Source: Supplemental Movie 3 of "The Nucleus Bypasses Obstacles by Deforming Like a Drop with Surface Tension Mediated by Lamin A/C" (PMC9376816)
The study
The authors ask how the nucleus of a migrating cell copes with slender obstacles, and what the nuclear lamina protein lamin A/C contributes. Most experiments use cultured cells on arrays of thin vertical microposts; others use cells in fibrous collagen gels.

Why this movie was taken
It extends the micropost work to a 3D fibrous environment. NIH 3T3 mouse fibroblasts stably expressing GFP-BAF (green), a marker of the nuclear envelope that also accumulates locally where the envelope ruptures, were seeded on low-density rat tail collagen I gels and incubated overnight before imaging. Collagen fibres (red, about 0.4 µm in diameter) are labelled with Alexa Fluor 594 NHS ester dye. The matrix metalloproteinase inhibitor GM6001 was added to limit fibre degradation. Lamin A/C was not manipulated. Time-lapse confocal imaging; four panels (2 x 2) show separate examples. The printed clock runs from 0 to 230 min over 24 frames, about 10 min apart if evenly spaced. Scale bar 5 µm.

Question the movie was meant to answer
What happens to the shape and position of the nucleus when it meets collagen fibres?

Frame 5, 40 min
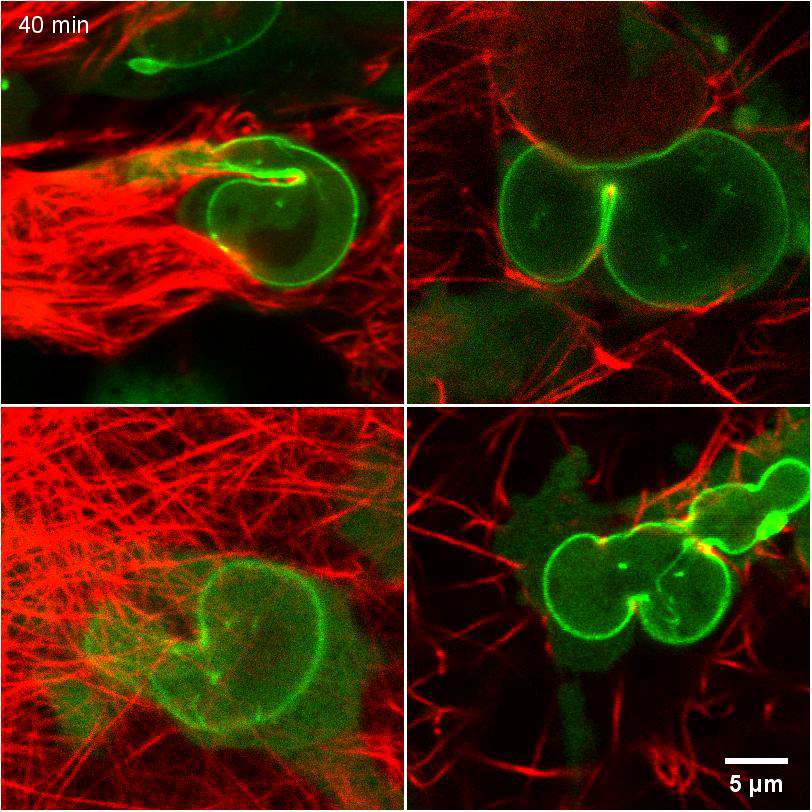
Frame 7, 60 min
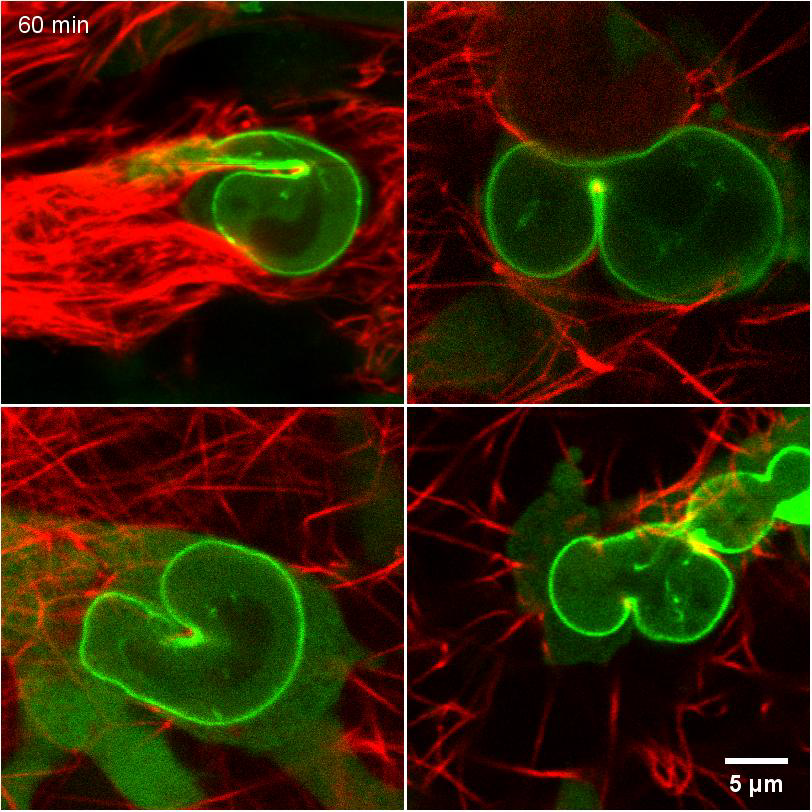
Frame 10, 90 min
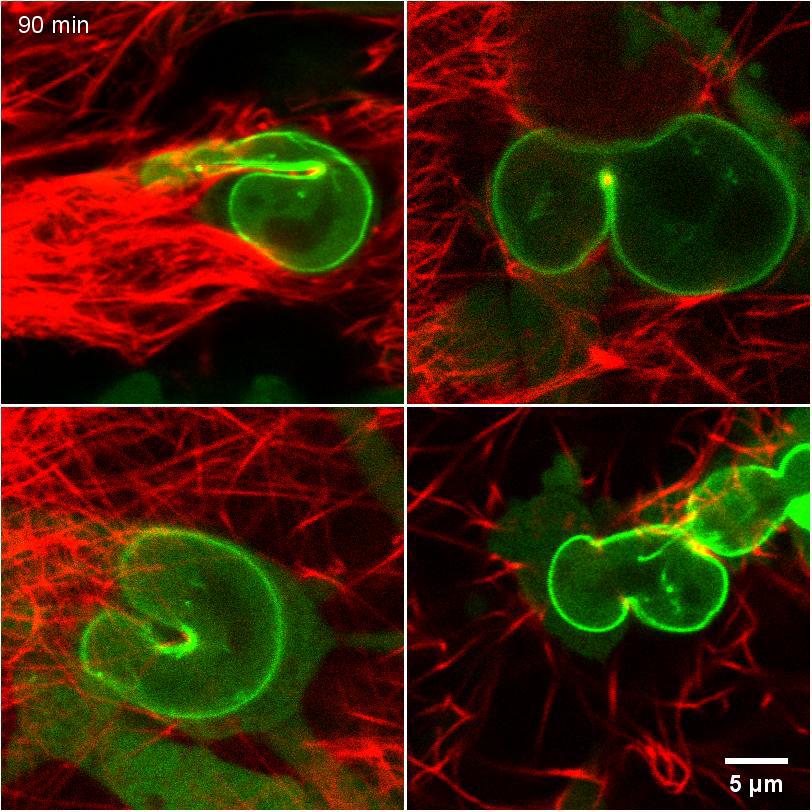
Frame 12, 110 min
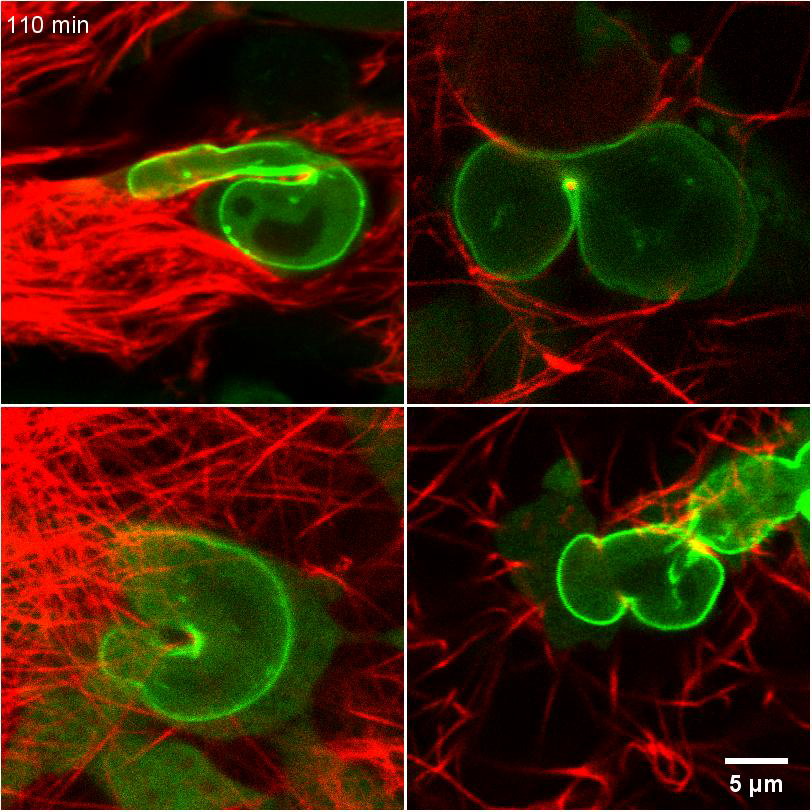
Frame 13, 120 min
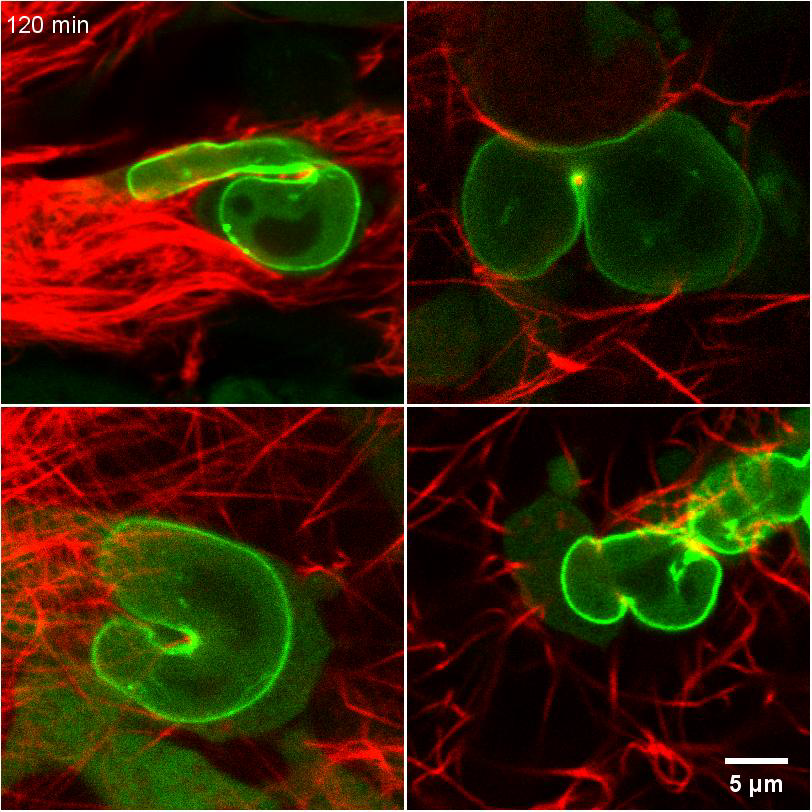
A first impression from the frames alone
GFP-BAF mass grows beside the leading lobe rather than at a fibre-pinched cleft. Seen: a compact GFP-BAF focus appears outside the smooth outline of the leading lobes by 20 min, becomes a very bright mass by about 60 min, persists without clear further growth, then leaves the field by about 120-140 min. It appears as the far lobes swell into view. Known: BAF binds exposed chromatin at envelope ruptures. Inference: the envelope may have failed where pressure inflates a new lobe, not where curvature at the fibre is greatest, with chromatin herniating through the gap. A folded bleb, a micronucleus or part of a neighbouring nucleus at the field edge would also fit.

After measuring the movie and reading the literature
One probable nuclear rupture; its cause is untested
In one of four filmed fibroblast nuclei squeezing through collagen, a very bright lump of the rupture marker GFP-BAF sits outside the nucleus in the notch between its two leading lobes; it is probably a ruptured bleb like those the same authors show on microposts, but the movie cannot say whether pressure, curvature or a fibre caused it.

The tests that would prove rupture (DNA, leakage, lamina, depth) are not in this file. What follows rests on one nucleus out of four panels, in one focal plane.

In the lower-right panel a nucleus squeezes through a collagen mesh and pushes two round lobes to the upper right. From frame 3 (20 min) a bright, filled bulb of GFP-BAF sits outside the envelope. It measures 1.9, 2.5 and 3.0 um2 in frames 3 to 5, then is cut by the field edge; its last trace is at frame 13. It moves with the nucleus and is saturated throughout. The object is real.

Its described position is wrong in part. The bulb does not rise from the smooth flank of a lobe but occupies the concave notch between the two leading lobes, about 2 um from the facing notch. A fibre lies 0.1-0.3 um from it, but 61-87% of positions on the same rim are as close at that threshold, so fibre distance argues neither way. A second BAF-bright mass lies at the fibre-pinched base by frame 6 and may be a fold. The start cannot be timed, because the leading lobe comes into focus between frames 1 and 3.

A ruptured bleb with BAF on exposed chromatin is the likeliest explanation, about 65%. Its strongest support is resemblance to Figure 1I, where the authors mark a similar bulb as rupture on microposts. The main rival is folded envelope: in Movie 2 a bright BAF patch at a post becomes a thin collapsed fold. A micronucleus or intact bleb cannot be excluded. Red inside the bulb is twice that of equally saturated rim, so a fibre overlaps it or its clipped green bleeds through. No second example appears in two GFP-BAF movies; the two lamin A movies cannot test BAF.

The paper already states that rupture on microposts was rare and usually not along the invagination, with ten nuclei plotted in Figure S1D. Its collagen figure, graphical abstract and movie legend show or mention no rupture. Lamin B dilution at the leading tip and not at the pipette cusp, with rupture favoured by curvature, is published, as is rupture in cells invading collagen.

What remains is one unremarked, probable rupture in collagen, in a paper whose abstract says obstacles do not cause rupture. Whether pressure, curvature or fibre contact chose the site is untested. A wider z-stack with a DNA dye and a nuclear reporter would settle the rupture itself.

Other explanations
(a) Folded or collapsed envelope: about 18%. For: in Movie 2 a lobe base at a post becomes a bright patch at frames 21-22 and a thin collapsed fold at frame 23, so bright BAF need not be rupture. Against: a filled bulb outside the outline for about 100 min. (b) Micronucleus or intact BAF-rich bleb coming into plane: about 12%. For: plane shift f1-f3. Against: no rim with darker interior, though saturation could hide it. (c) Part of a neighbouring nucleus: about 3%. Against: attached at the notch, moves with this nucleus, begins as a 1.6 um bulb inside the field. (d) Collagen bleed-through or display artefact: about 2%. For: red inside the bulb is about twice that of equally saturated rim (92 v 41, 106 v 44, 60 v 29), so a fibre overlaps it or its clipped green is much brighter and bleeds. Against: red falls below 40 by f6-f7 while green stays saturated.

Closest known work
Nearest: PMC9376816 (source, opened): same cells and marker, BAF rupture foci away from invaginations on microposts; differs in substrate. PMC8928808 (opened): lamin B dilutes at the leading tip of aspirated nuclei, not at the cusp at the pipette wall; rupture follows high curvature, with curvature judged sufficient without pressure; cancer cells, pores, pipettes. PMC12933115 (opened): blebs in confinement fill with DNA and burst; cGAS foci mark rupture in cells invading 3D collagen; melanoma. PMC8909658 (opened): BAF-dependent recruitment at laser ruptures, NIH3T3 among the cells. PMC12583611 (opened): rupture in confined migration. PMC4833568 (Denais 2016): could not be opened. Left as new: only one unremarked probable instance in a 3T3 nucleus in collagen.

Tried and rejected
Fibre contact as an argument: the bulb is close to a fibre, but so is most of the rim, so I withdrew it. Intensity kinetics (saturated). Growth after f5 (cropped; f6-f7 areas in a check may include the panel border, discarded). Timing of onset (focal change). Leakage from nucleus/cytoplasm boxes and trailing-rim fixed ray: regions landed on moving structures; discarded. Blob detector on other panels: top-right and bottom-left at most 86 px, but top-left 58-481 px at envelope-envelope or collagen contacts, so the detector alone does not separate rupture from folds. In Movies 1-2 it picked invagination tips and double-membrane folds.

